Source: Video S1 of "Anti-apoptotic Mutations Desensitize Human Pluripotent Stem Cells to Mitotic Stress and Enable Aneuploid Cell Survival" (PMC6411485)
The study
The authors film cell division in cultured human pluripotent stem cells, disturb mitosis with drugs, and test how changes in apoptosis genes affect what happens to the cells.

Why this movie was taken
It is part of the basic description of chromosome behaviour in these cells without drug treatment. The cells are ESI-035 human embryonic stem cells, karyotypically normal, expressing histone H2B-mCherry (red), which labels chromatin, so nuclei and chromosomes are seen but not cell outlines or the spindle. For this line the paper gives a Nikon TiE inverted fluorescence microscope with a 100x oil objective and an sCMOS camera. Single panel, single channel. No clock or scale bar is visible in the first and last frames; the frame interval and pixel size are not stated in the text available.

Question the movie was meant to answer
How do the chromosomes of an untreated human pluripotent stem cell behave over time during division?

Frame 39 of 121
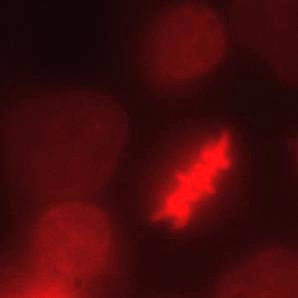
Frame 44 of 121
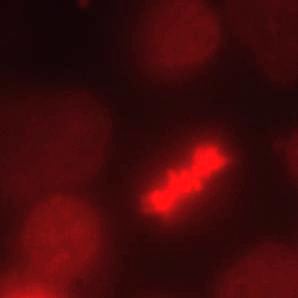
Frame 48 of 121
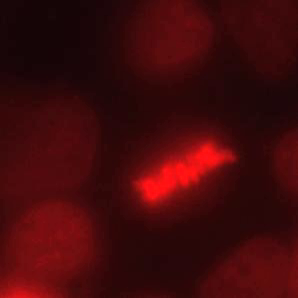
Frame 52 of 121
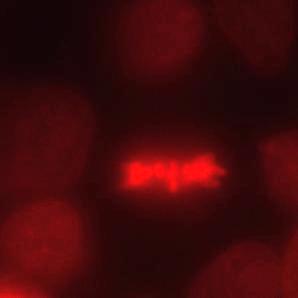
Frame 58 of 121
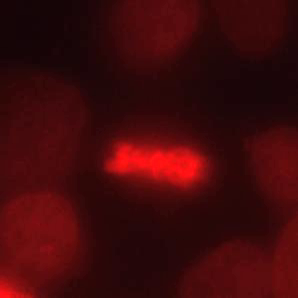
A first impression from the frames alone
An aligned plate turns by about a right angle before anaphase, in uneven steps but one net direction. The plate starts roughly upright and ends roughly level, with early reversals and then a sustained turn. Interphase neighbours drift but do not turn with it. The first spindle axis therefore lies almost at right angles to the axis finally used for division. The final axis runs between the flanking nuclei and roughly along the taller dimension of the prophase nucleus. The cell may have built its spindle on an axis set by centrosome position and then corrected it toward a cell-shape or contact cue. Metaphase rotation is known in epithelia. So large a correction in an undrugged pluripotent cell is not part of the stated background. The rotation is seen; the cue and the cortical motor are inference.

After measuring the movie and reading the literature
Aligned chromosomes turn about 83° before the cell divides
In one untreated human stem cell, the lined-up chromosomes swing jerkily through about 83 degrees and settle before the cell divides, a larger example of a turning already known in dividing cells, whose cause this movie cannot show.

The evidence that would show why the plate turns is missing: there is no membrane or pole marker, and only chromatin is labelled. What can be tested is whether it turns, and it does.

In one cell, the newly aligned plate stands nearly upright, about 16-19° clockwise from vertical. From about frame 37 to 56 it swings clockwise by a fitted 83° (raw net 77° over frames 31-58), then levels off before anaphase at about frame 59. Its daughters part 13-21° from vertical, almost at right angles to the first spindle axis. Plate length and width hardly change, so the turn lies in the plane of view. With the plate masked, the neighbours turn only 3°, and the same method recovers artificial turns to within 0.3°. Stage and tissue rotation are excluded.

Is the turn directed? Only marginally. Sixteen of 27 steps go forward and 11 back. When signs are shuffled, a net turn this large arises with p = 0.052 frame by frame, or 0.023 and 0.012 on coarser sampling, in a cell singled out because it turned. Successive steps anticorrelate, as outline jitter would produce, so the small reversals may not be biology.

The proposed cue is weakly supported. The nucleus is taller than wide, but its axis wobbles over some 60° and, just before breakdown, misses the division axis by 27-55°. The upper daughter ends against a neighbour. A whole rounded cell rolling would look the same as a spindle turning. Ordinary spindle rotation is the best explanation because it is common; steering and wandering cannot be separated.

Other cells do not repeat it at this size. In the second untreated movie the plate's net 28° change is no more than wandering would give (p = 0.44). The Figure 1A cell, by eye, barely turns. So a near-right-angle turn is seen in 1 of 3 cells; the nocodazole movie cannot test it.

The source paper calls this movie normal mitosis; in the passages, Figures 1, 3 and 5 and the supplement I examined, it reports durations and errors, not rotation. Elsewhere the behaviour is established. Mouse embryonic stem cell plates rotate extensively and settle before anaphase inside colonies, frog epithelial spindles rotate to the long axis before anaphase, and human iPSC spindle rotation has been quantified. What is left as new is one unremarked human embryonic stem cell example, measured in-plane.

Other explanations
(1) Undirected wandering of a weakly anchored spindle that ends far from its start: about 45%. For: sign-flip p up to 0.052 here and 0.44 in mmc6; mouse ES-cell plates show extensive rotations, decreasing 10-15 min before anaphase inside colonies (PMC8349555). Against: p = 0.012-0.023 on coarser sampling, which damps outline jitter, and plateaus at each end. (2) Whole-cell rotation of the rounded cell: about 15%; untestable with H2B alone. Neighbours do not turn, but a round cell could roll among them. (3) Stage, camera or colony rotation: under 1%. (4) Out-of-plane tilt read as rotation: under 5% (constant length and width). (5) Plate-outline change (arms, focus) inflating single steps: likely; the step anticorrelation of -0.47 fits it. It cannot make the net turn, and the 'reversals' may largely be this.

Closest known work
Nearest: PMC8349555 (opened at passages): mouse ES cells in 3D colonies, plate tracked by H2B-RFP, 'extensive rotations' decreasing 10-15 min before anaphase inside colonies. Same: pluripotent cells, plate as proxy, settling before anaphase. Left as new here: only that one human ES cell does it, by about 83° in-plane. PMC5839792 (opened at passages; summarises Larson and Bement 2017, not itself opened): Xenopus epithelium, slow rotation to the cell long axis after metaphase, then oscillation, then anaphase; has many cells. PMC12179144 (opened at passages): human iPSC monolayers with GFP-tubulin, spindle rotation rate quantified; division angle is measured relative to the dish, not in-plane. PMC4958339 (opened at passages): fly wing disc spindle angles vary widely before anaphase. PMC10791920 (opened at passages): RPE-1 centrosomes on the shortest nuclear axis. PMC12193269 (opened at passages): HeLa/NIH3T3, prometaphase long axis predicts spindle orientation.

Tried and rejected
Field rotation: rejected by masked registration with synthetic positive control. Out-of-plane tilt: rejected by constant length and width. A claim that the second movie repeats a directed turn: withdrawn, p = 0.44. Regular oscillation: no sign about the fitted ramp (residual lag-1 about 0). Cell outline from cytoplasmic signal: not recoverable. Fixed-threshold nucleus segmentation merged neighbours, replaced by watershed, whose right edge is ragged, so nuclear angles are good only to about 10-20°. Rotation speed in real time: not given, interval unstated.

